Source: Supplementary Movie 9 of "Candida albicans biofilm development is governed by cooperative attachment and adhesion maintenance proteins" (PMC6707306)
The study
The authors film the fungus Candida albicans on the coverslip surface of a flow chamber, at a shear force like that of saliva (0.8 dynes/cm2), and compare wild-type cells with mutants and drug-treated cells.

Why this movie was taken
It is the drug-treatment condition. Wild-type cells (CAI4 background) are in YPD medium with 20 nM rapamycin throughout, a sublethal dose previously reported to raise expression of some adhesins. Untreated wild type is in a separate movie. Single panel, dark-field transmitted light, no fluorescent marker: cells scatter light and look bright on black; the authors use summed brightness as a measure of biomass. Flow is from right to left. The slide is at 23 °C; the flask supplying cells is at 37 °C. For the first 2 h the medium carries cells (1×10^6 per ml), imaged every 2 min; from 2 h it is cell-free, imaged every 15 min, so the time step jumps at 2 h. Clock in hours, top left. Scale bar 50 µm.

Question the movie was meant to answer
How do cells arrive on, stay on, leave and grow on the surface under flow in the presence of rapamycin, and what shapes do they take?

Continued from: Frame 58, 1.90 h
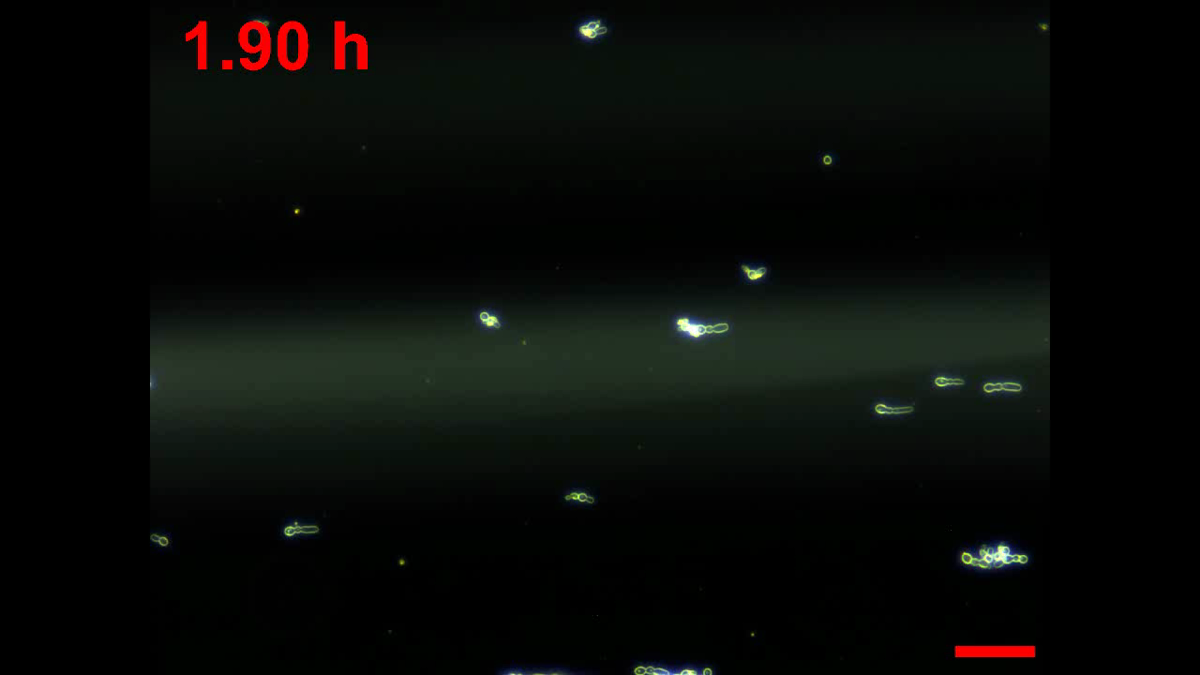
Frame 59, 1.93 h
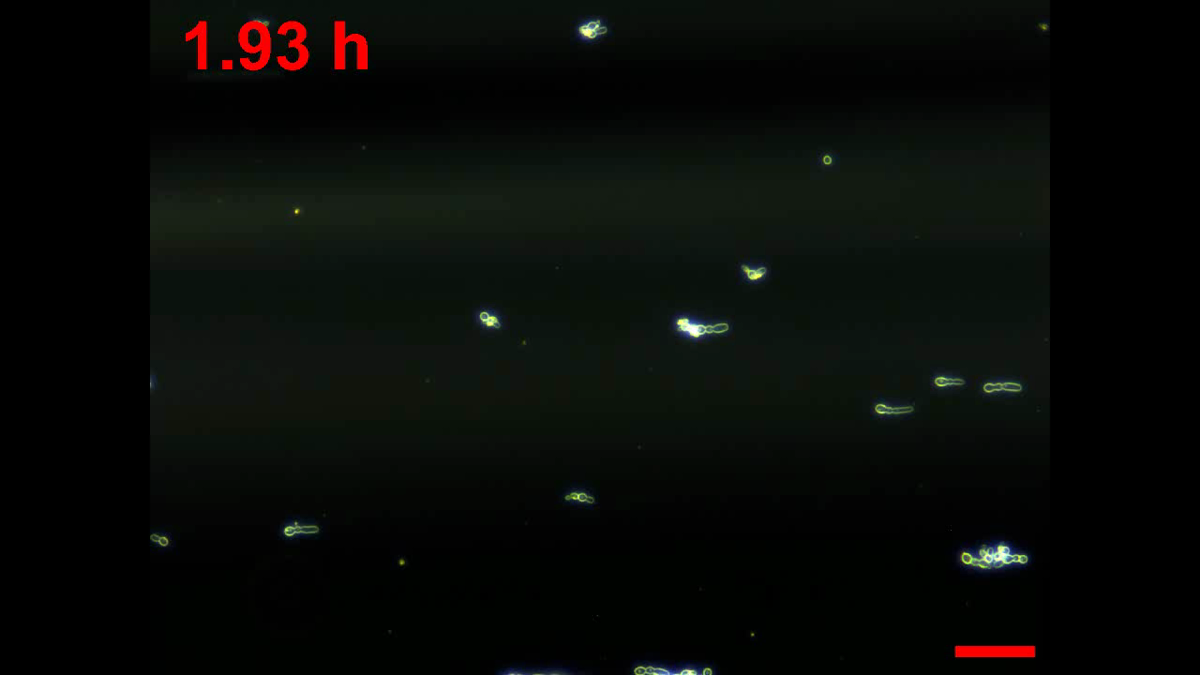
The attached Candida cells keep their places and outlines over these two minutes, with no clear landing, loss or growth. The small cell or pair that first appeared near the downstream end of the upper edge at 1.90 h is still there, so it has held against the flow for at least one interval, though the clock still hides part of it.

The bright broad band is gone and fainter ones cross elsewhere, with no new settler on the glass beneath. This fits suspended cells or clumps passing well above the surface, beyond the reach of wall adhesins.

Cell supply is due to stop at 2 h, so the founders of any biofilm here are nearly set: about a dozen and a half well-separated cells and groups, mostly joined cells. Once the medium is cell-free, added biomass should come mainly from growth, which will test rapamycin's cost better than these short intervals can.

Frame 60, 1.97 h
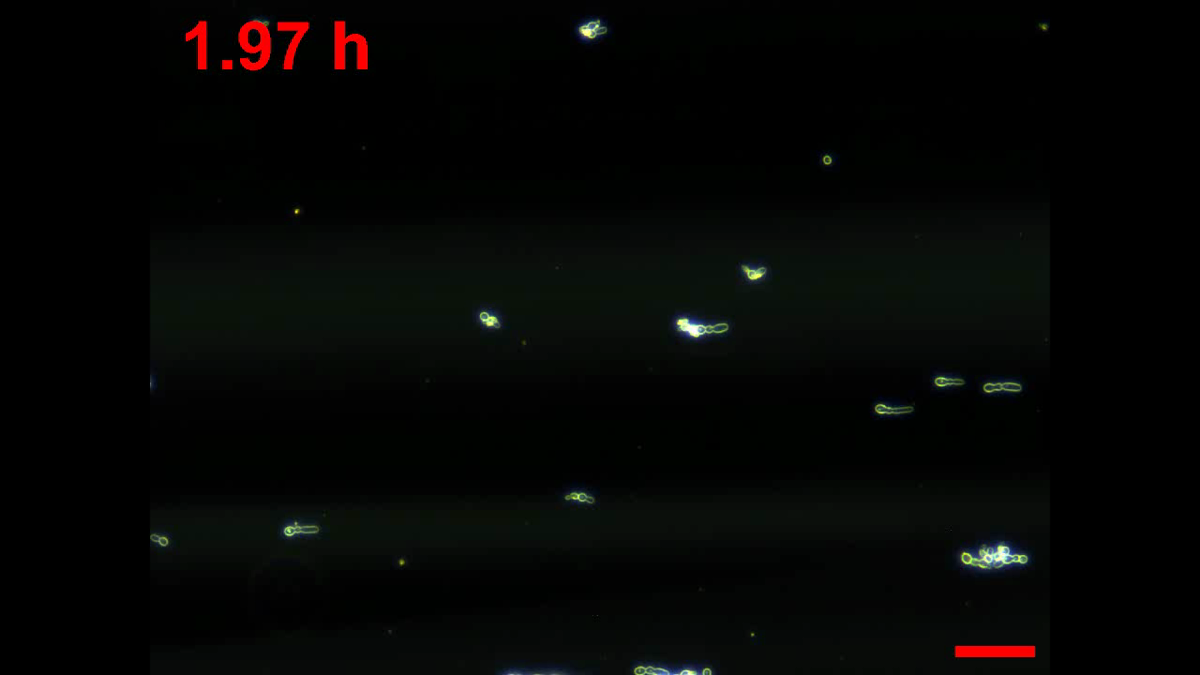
The attached Candida cells again hold against the flow, with no visible landing, loss or growth over these two minutes. Each group keeps its outline, including the large upstream aggregate and the stretched group at the lower edge. The small cell or pair near the downstream end of the upper edge is still there, so it has probably stuck.

Only faint haze now lies along the flow, weaker and in different places than before, so suspended cells are probably still passing above the glass without reaching it. That haze also adds scattered light, so a drop in total brightness here would not mean lost biomass.

This is close to the starting state for the cell-free phase: mostly joined or filament-like cells, with one lone round yeast on open glass that shows no clear bud. Two minutes cannot reveal whether rapamycin is slowing growth.

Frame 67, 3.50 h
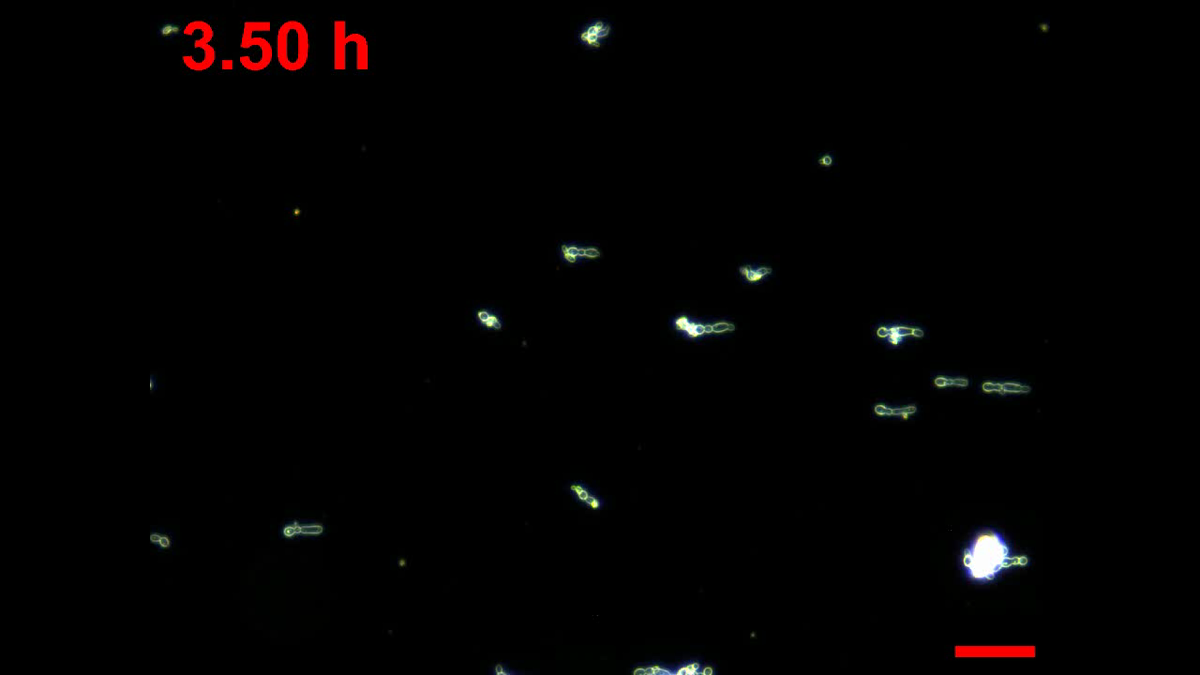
Attached Candida cells keep growing slowly, now increasingly by budding, while the largest mass gain comes from capture. The upstream three-cell chain lengthens by about 5 µm in 1.5 h, with new buds at its end and side, and the lone round yeast gains a probable bud by 3.25 h. Neighbouring filament-like cells, which extended at up to 4–5 µm/h during seeding, now manage under 2 µm/h, with constricted, rounded ends. Growth thus shifts toward yeast or pseudohyphal form, as expected after leaving the warm flask for 23 °C. Rapamycin could slow it too.

Founders were not quite set at 1.97 h: in the single step to 2.00 h two preformed groups land and hold, one later extending its upstream tip, and the lower chain, formerly the doublet, gains a bright cell at its upstream end. This chain swings oblique to the flow by 3.00 h, still held at some point, and the most downstream lower-edge group largely leaves view.

Between 3.25 and 3.50 h a dense mass about 20 by 27 µm appears on the large upstream aggregate, far too quickly for budding. It was probably a clump shed upstream and caught by cell–cell adhesion, so cell-free medium does not make growth the main source of biomass, as I expected.

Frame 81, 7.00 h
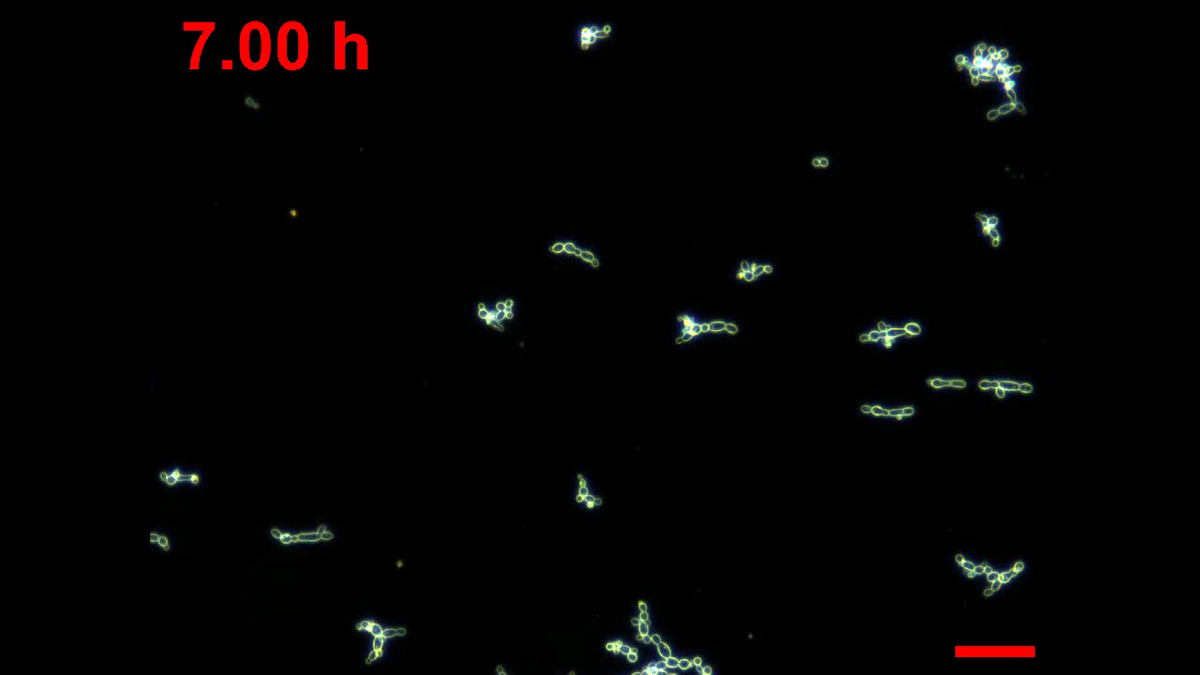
Attached Candida is growing by budding, but larger gains and losses come from one abrupt, field-wide step. Between 4.00 and 4.25 h several multicellular groups land, the largest about 40 µm across, far too fast for budding, and covered area rises by over 40%. In the same step the dense mass, which had slid downstream by 4.00 h, disappears and leaves branched chains, a group in the upper mid-field loses its bunched cells and turns oblique, and the lower chain swings. Such synchrony suggests a brief flow disturbance, a shower of clumps shed upstream, or both. I overstated the mass as biomass gain: that bond was temporary, and whether it was all cells is uncertain.

A smaller joint step follows between 5.50 and 5.75 h. A newcomer near the lower edge loses its long trailing arm, perhaps sheared off at a cell junction, while its branched base holds. A mid-field group meanwhile gains or unfolds several cells, and the upper-edge group opens.

Otherwise the cells bud. The lone yeast becomes a doublet of near-equal cells, the upstream three-cell chain's side bud swells, and neighbours add oval cells at their ends. These constricted cells look like yeast or pseudohyphae, with no clear hyphae, so 20 nM rapamycin has not stopped growth.

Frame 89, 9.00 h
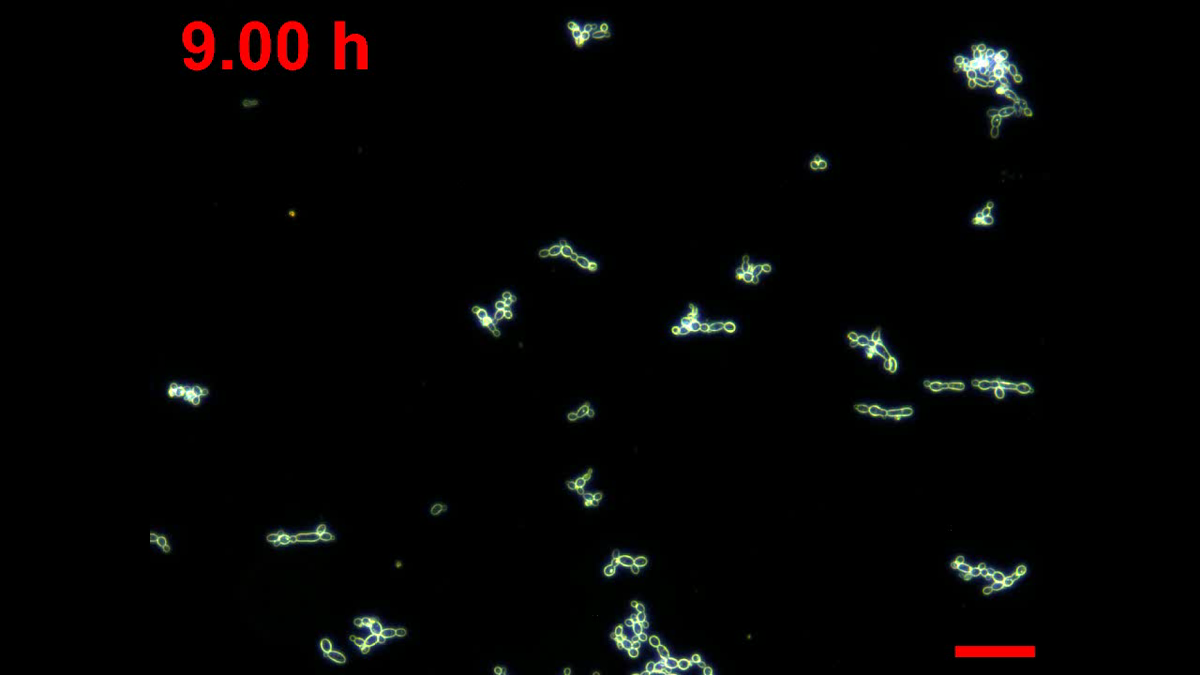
Attached Candida keeps growing by budding, while clumps from upstream land, re-settle and break apart in synchronised steps. The former lone yeast shows a third cell by 8.00 h, which enlarges by 9.00 h. Several groups gain oval cells at constricted junctions, and none shows a clear hypha, so growth continues as yeast or pseudohyphae under rapamycin.

Between 7.00 and 7.25 h a multicellular group lands mid-field and a compact one near the downstream edge, while a group near the filament-like cells swings from along the flow to across it. By 7.50 h the mid-field group has slipped and shifted sideways, each by roughly 20 µm, and opened out, then it holds until 8.50 h. By 8.75 h only about three cells remain, where its downstream end lay. Its glass anchor thus outlasted a cell–cell junction, supporting the earlier guess about the sheared arm and showing that either bond can fail first.

By 8.50 h a branched group settles in the lower mid-field as one near the downstream edge disappears, and by 8.75 h a group near the upstream edge loses cells. Each step involves separated groups, with stillness between, so colonisation here is turnover in pulses as well as accumulation. Any rapamycin effect on that balance needs the untreated movie.

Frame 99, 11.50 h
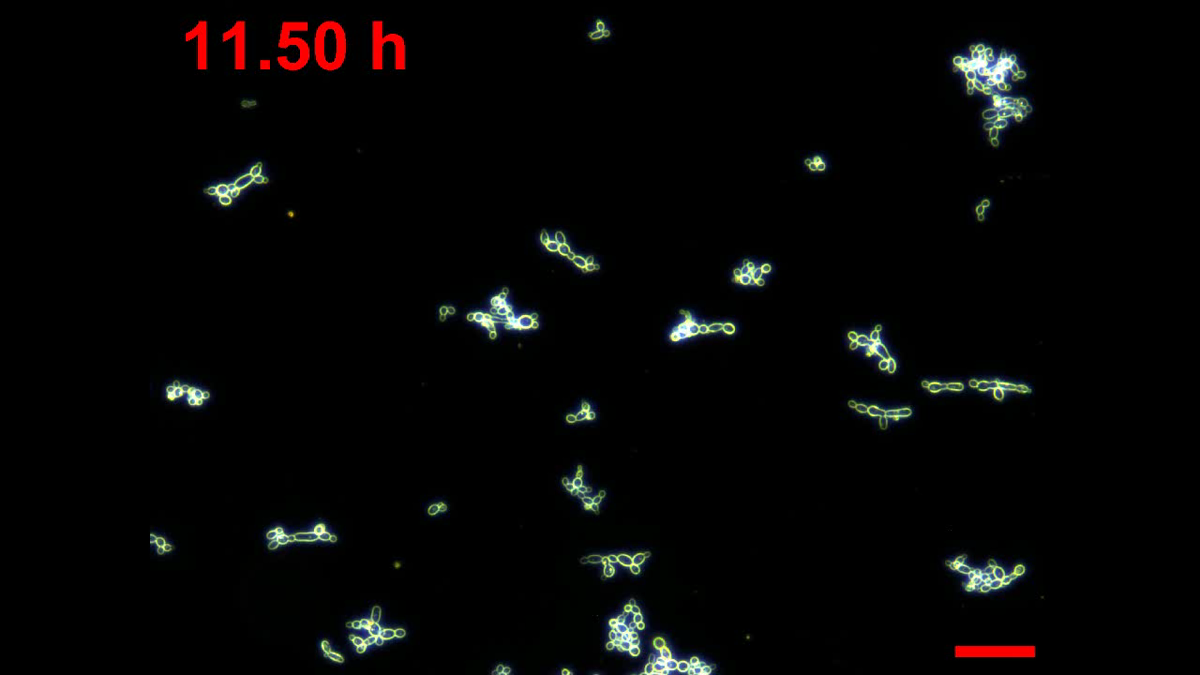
Attached Candida passes through another short burst of turnover, then mainly buds in place. Between 9.50 and 9.75 h the group near the upstream edge and the one at the upper edge each drop to a few cells, and a pair settles downstream of the mid-field cluster. Meanwhile a multicellular group lands crosswise to the flow. By 10.00 h it has slid about 25 µm downstream, turned oblique and stuck, while another at the downstream edge has come and gone. The clustered timing suggests a shared cause, perhaps clumps shed upstream striking residents or a brief flow disturbance.

The mid-field cluster gains cells, including a large rounded one, on its upstream side by 10.25 h, so capture is not confined to sheltered downstream ends.

Afterwards most groups hold. A three-cell cluster gains at least one cell, and an upstream chain grows a side bud. Constricted junctions still suggest yeast or pseudohyphae, without clear hyphae, so growth continues slowly under rapamycin.

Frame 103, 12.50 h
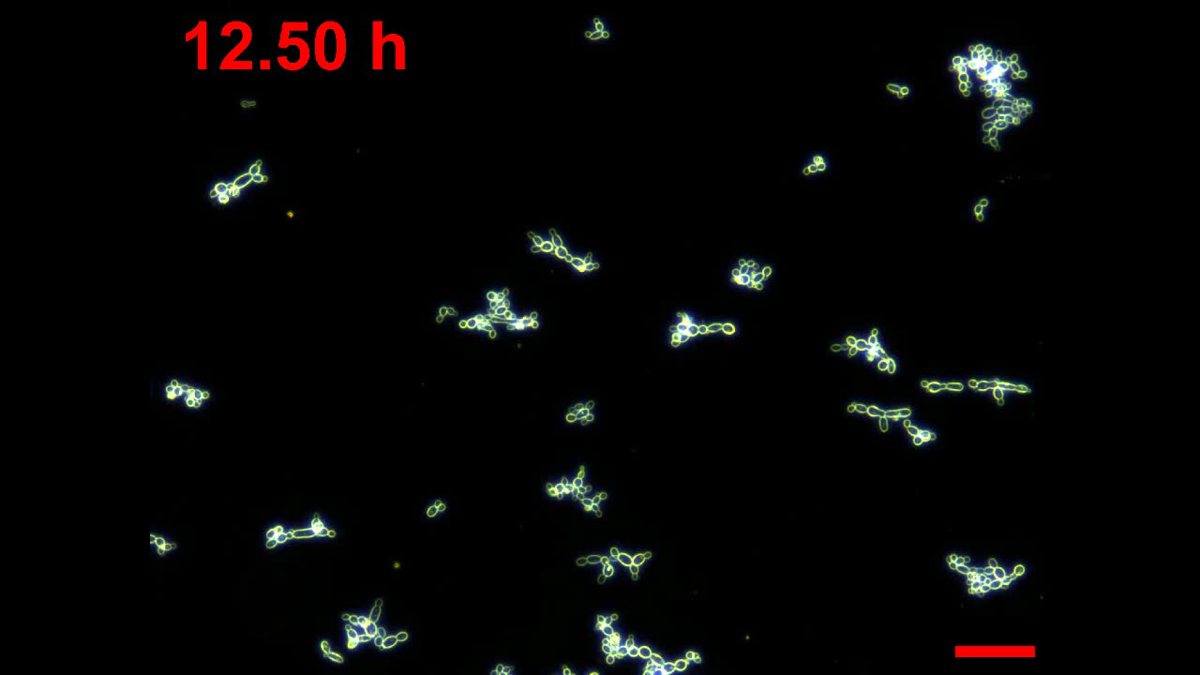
Attached Candida passes through a further synchronised bout of turnover, between 12.00 and 12.25 h, with mainly slow bud enlargement on either side. In that one step, a compact group lands beside the side-budded upstream chain and a small pair or triplet settles near the big upstream aggregate. Both are still there at 12.50 h.

Separated residents change at the same time. One group near the upstream edge and another lower mid-field gain or expose cells on their downstream sides, while a branched group's arms swing downstream. The looped group near the lower edge opens into a chain meeting its neighbour. Such widespread rearrangement favours a brief flow disturbance over the isolated clump impacts I suggested earlier, although a shower of shed clumps could accompany it. Some apparent gains are therefore probably unfolding rather than capture or budding.

Glass anchors mostly hold. Side buds lengthen slightly and junctions stay constricted without clear hyphae, so growth continues under rapamycin but remains secondary to these mechanical changes.

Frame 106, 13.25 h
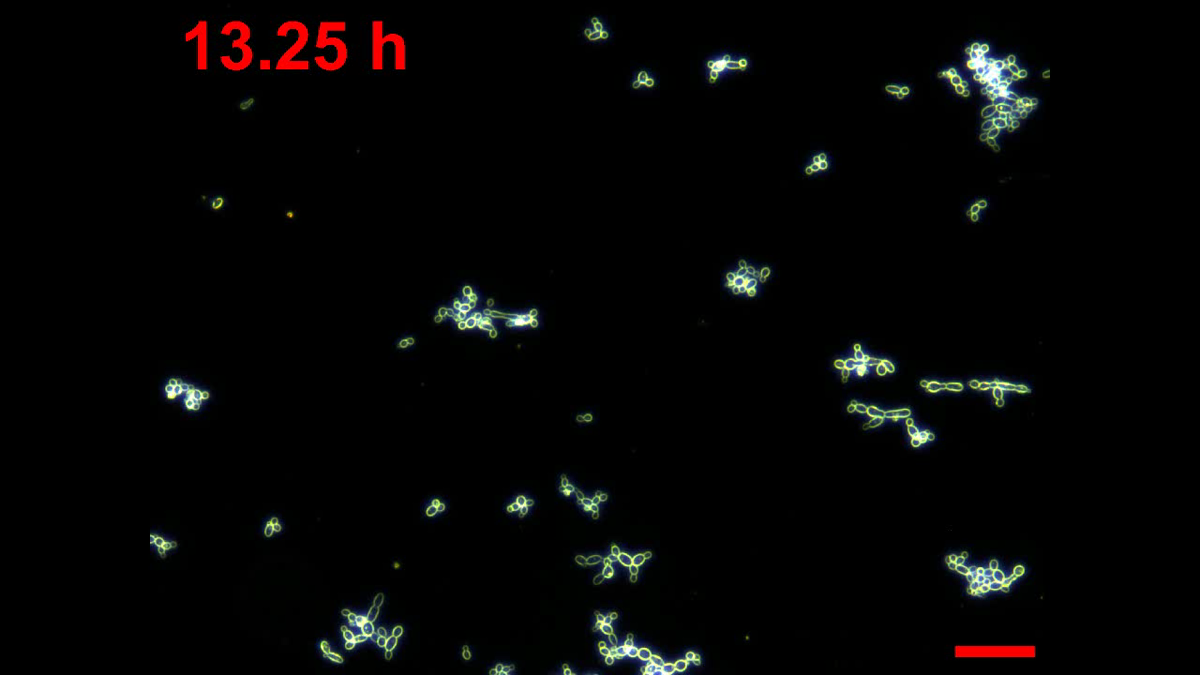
Attached Candida now loses more than it gains, in two synchronised bouts. In the first, between 12.50 and 12.75 h, a compact group shrinks to a doublet, and the branched group below it loses cells as a cluster of about four settles roughly 25 µm downstream, possibly its own fragment re-caught. A chain lands downstream of mid-field, and the first chain catches a bright, probably stacked mass on its downstream end.

In the second, between 13.00 and 13.25 h, three groups vanish, including that newcomer and the first chain, a founder held since early seeding. Two downstream groups leave only about one and three cells respectively. Covered area falls by about 15%, the largest net loss so far. Two small groups appear near the upper edge and a doublet settles downstream of the mid-field cluster, so breakage and landing again coincide, favouring a brief flow disturbance. Glass anchors, which mostly held in the last bout, now fail more often.

Cells piled above the glass meet faster flow, so the mass caught by 12.75 h may have added enough drag to pull the whole first chain off. Surviving small clusters enlarge slightly by budding, still without clear hyphae, so growth under rapamycin does not offset these losses here.

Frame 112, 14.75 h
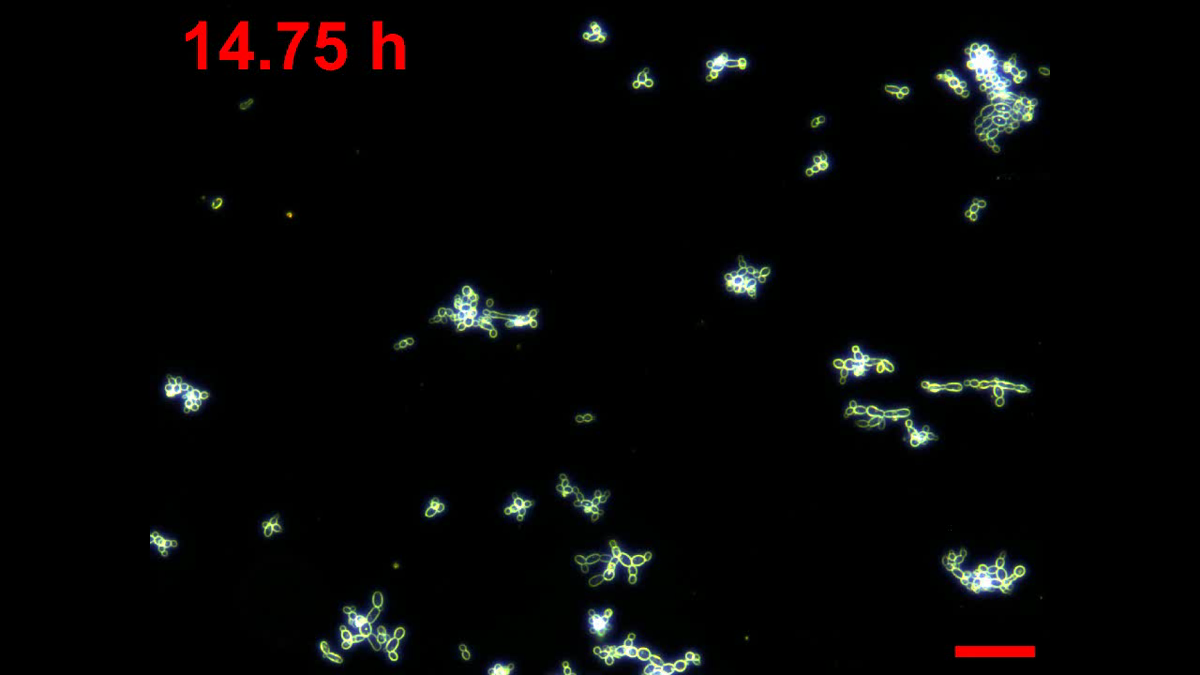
Attached Candida now enters a quiet stretch in which no group visibly leaves, so slow budding makes up more of the change. Covered area rises by only about 11% in 1.5 h. The doublet that settled downstream of the mid-field cluster by 13.25 h gradually becomes a short chain of three, and the branched group in the lower field gains a side bud on its downstream arm. The isolated central doublet hardly changes, so growth is uneven. New cells remain oval with constricted junctions, still yeast or pseudohyphae rather than hyphae under rapamycin.

Landing continues on a small scale: a doublet appears between 14.00 and 14.25 h near a small cluster in the upper field and holds. A branched group near the lower edge draws into a compact, brighter clump by 14.50 h, and the mid-field cluster's core brightens by 14.75 h. These steps are probably folding, stacking or capture, since budding is slower. The calm after 13.25 h supports discrete disturbances rather than steady erosion, and shows that the surviving glass anchors can bear ordinary shear.

